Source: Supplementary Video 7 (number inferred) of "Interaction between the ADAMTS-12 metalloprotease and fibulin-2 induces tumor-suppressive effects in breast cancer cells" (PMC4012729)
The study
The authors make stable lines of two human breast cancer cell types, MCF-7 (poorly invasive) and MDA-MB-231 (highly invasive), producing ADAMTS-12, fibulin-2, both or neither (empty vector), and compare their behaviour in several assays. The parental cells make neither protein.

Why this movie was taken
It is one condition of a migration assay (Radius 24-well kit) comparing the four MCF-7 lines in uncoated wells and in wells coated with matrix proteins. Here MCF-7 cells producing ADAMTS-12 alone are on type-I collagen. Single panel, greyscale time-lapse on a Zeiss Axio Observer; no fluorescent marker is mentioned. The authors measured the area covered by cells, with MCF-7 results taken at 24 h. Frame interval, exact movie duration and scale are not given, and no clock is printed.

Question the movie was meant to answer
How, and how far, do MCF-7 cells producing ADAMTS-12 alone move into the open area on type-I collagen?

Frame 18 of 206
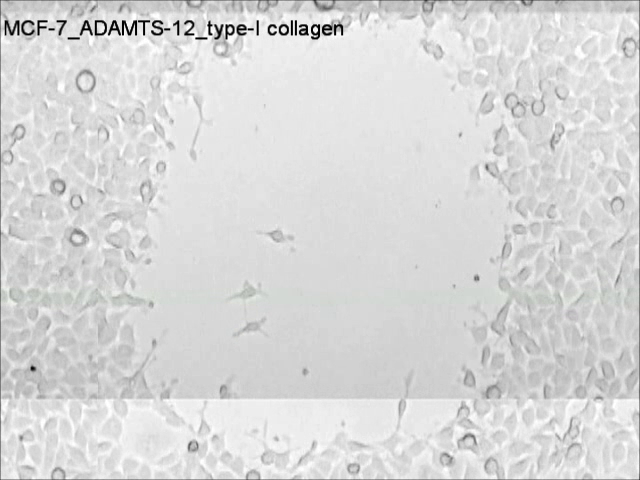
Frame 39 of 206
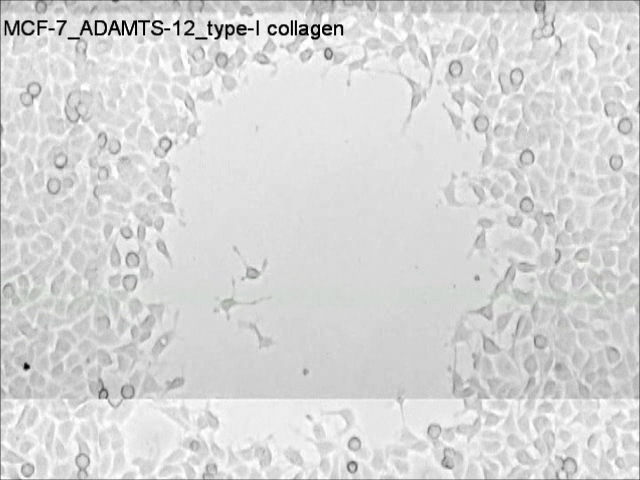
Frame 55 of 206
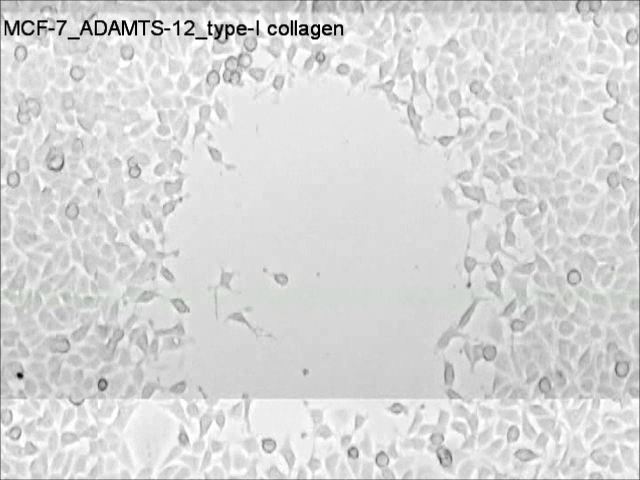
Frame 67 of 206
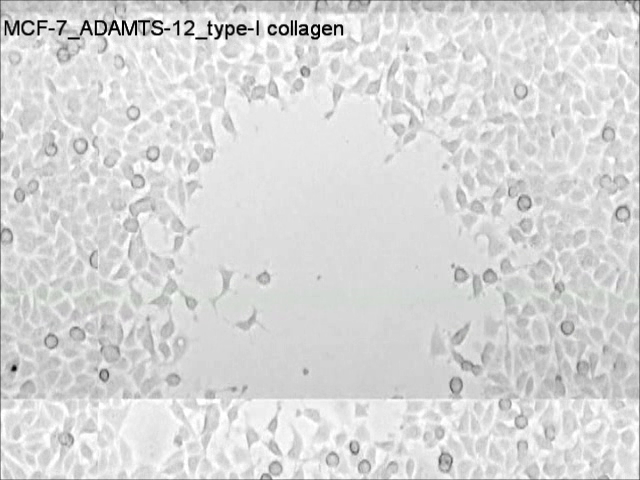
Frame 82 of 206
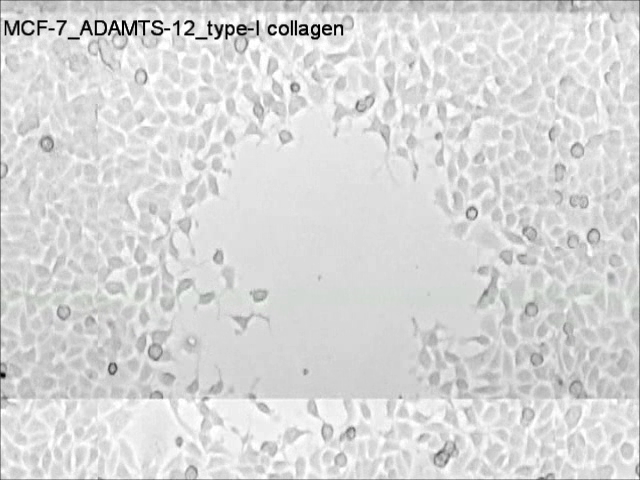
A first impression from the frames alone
The rear of the left sheet moves away from the opening while the front moves in, so the sheet stretches. Seen: the black particle on the far-left sheet moves outward, away from the gap, by roughly one to two cell widths between about frames 18 and 88, then nearly stops. Fixed specks on the bare surface stay in place, so stage drift is unlikely. From about frame 55 to 158 the small dark round cell, nearer the front, is carried inward by about two cell widths. The distance between the two grows by roughly half, yet no lasting hole opens between them. Inference: cells between them must spread, divide or rearrange, so early closure is not simple inward translation of the sheet. The rear may be spreading or being pushed outward. The notes used the dark cell only as a possible dying cell, not as a tracer.

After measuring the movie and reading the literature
Rear particle's drift is local, not sheet-wide
The black particle thought to show the rear of the cell sheet moving backwards follows only the cell or few cells around it, while the imaged rear of the sheet stays put on average and cells nearer the gap move in, as is usual when a cell layer closes a gap.

Tests that could not be run come first. No fixed mark was identified in the left tile, so tile drift is excluded only indirectly; the seam test failed its own control. Cells were not followed as lineages, and the sheet beyond the picture edge is not imaged.

Both motions reported by the first reader are real. The black particle (n=1) moves about 29 px, or 1.7 cell spacings, outward by frame 85; the dark cell (n=1) moves 38 px inward between frames 55 and 157; their separation grows by about 60%. But the particle is clipped by the picture edge at frame 85 and later drifts back 6-11 px, so its stop is partly the border. The picture is also a mosaic: the particle lies in a different tile from the fixed specks, which therefore cannot exclude left-tile drift.

The main claim is that the rear was stretched backwards. Mean motion of the outer rear strip was +0.8+-2.0 px over frames 3-85 and +1.4+-3.1 px over frames 19-157; cells just across the seam moved about +22 px towards the gap. Only 1 of 13 rear height bands, the one holding the particle, moved outward by more than 10 px. Imposed shifts were recovered. A shift of the whole tile would have moved all bands.

How local is the particle's motion? With the particle masked, the ring 6-12 px around it moves -24.8 px, further than any of 14 fake paths. The next ring, 12-20 px, moves only -5.1 px (4 of 14 fakes as far), yet shares the particle's steps (correlation 0.51, fakes at most 0.19). At 20-28 px nothing remains; at 28-40 px the net is -5.8 px but uncorrelated. So the particle follows its cell and perhaps adjoining cells. I no longer claim one cell throughout: around frames 33-42 the cell beneath it appears to divide or change. Rear tracers wander with SD 11 px; 0 of 106 retained tracers went as far, but 44 of 150 were lost.

What survives is modest: the sheet does not translate as a block. That divisions and rearrangement fill the extra distance is inferred from 3 visible round-to-doublet events and unvalidated density counts.

Other movies show 0 of 4 with a comparable retreat, although 2 of 4 show about 9 px of outward drift on the left, and right rear strips are slightly outward; tile drift is not excluded there. A near-zero, occasionally backward rear is already described, as are faster MCF7 edges. The source paper measures covered area only.

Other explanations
1) Whole imaged rear retreats or is pushed outward: against, means +0.8+-2.0 and +1.4+-3.1 px; about 5%. The rear beyond the picture edge is not imaged and is untested. 2) Left tile drift: the speck control is invalid because of the seam, but tile drift should move all left texture and 1 of 13 bands does so by more than 10 px; about 3%, unless inward motion cancels it exactly. 3) Particle slides over cell tops, throughout or at times: against, the 6-12 px ring co-moves (0 of 14 fakes); a short hop near frames 33-42 is possible; about 7%. 4) Local outward patch of a few cells: not excluded, included in the best explanation; supported by the 12-20 px step correlation, not by its net motion. 5) Stretch as a velocity gradient towards the front: supported, ordinary. Its step at x=97 is at a seam of unknown width, so the number of rows over which it decays is not known.

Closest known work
PMC5990758 (opened at passages), nearest: migrating monolayer strips; cell velocity decreases with distance to the front, is still zero far from it and is occasionally negative. Same: near-zero rear, occasional backward motion, gradient. Differs: division mostly inhibited, straight strips, not MCF-7. PMC4831833 (opened at passages): MCF7 and MDCK islands, PIV; velocities highest at edges compared with interiors. Differs: outward-expanding islands, no gap, no ADAMTS-12. Left as new: nothing beyond this cell line and geometry. Not opened, abstracts only: PMC4109844, waves of coordination; PMC13404738, growth-driven closure of large circular gaps.

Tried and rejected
Seam registration: its own control failed, uninformative. Whole-picture optical flow: smooths across seams, unstable in the empty centre. First tracks with a wrong y offset, redone in a check. Shifted-region control: sampled other cells, replaced by pairwise imposed shifts. Square windows around the particle: mix host and neighbours, replaced by rings. Dark cell as sheet tracer: surroundings also move inward (+19 to +31 px against +30) but step correlation is -0.05 to 0.09. My first wording, 'one cell', is narrowed to 'local' after checks.

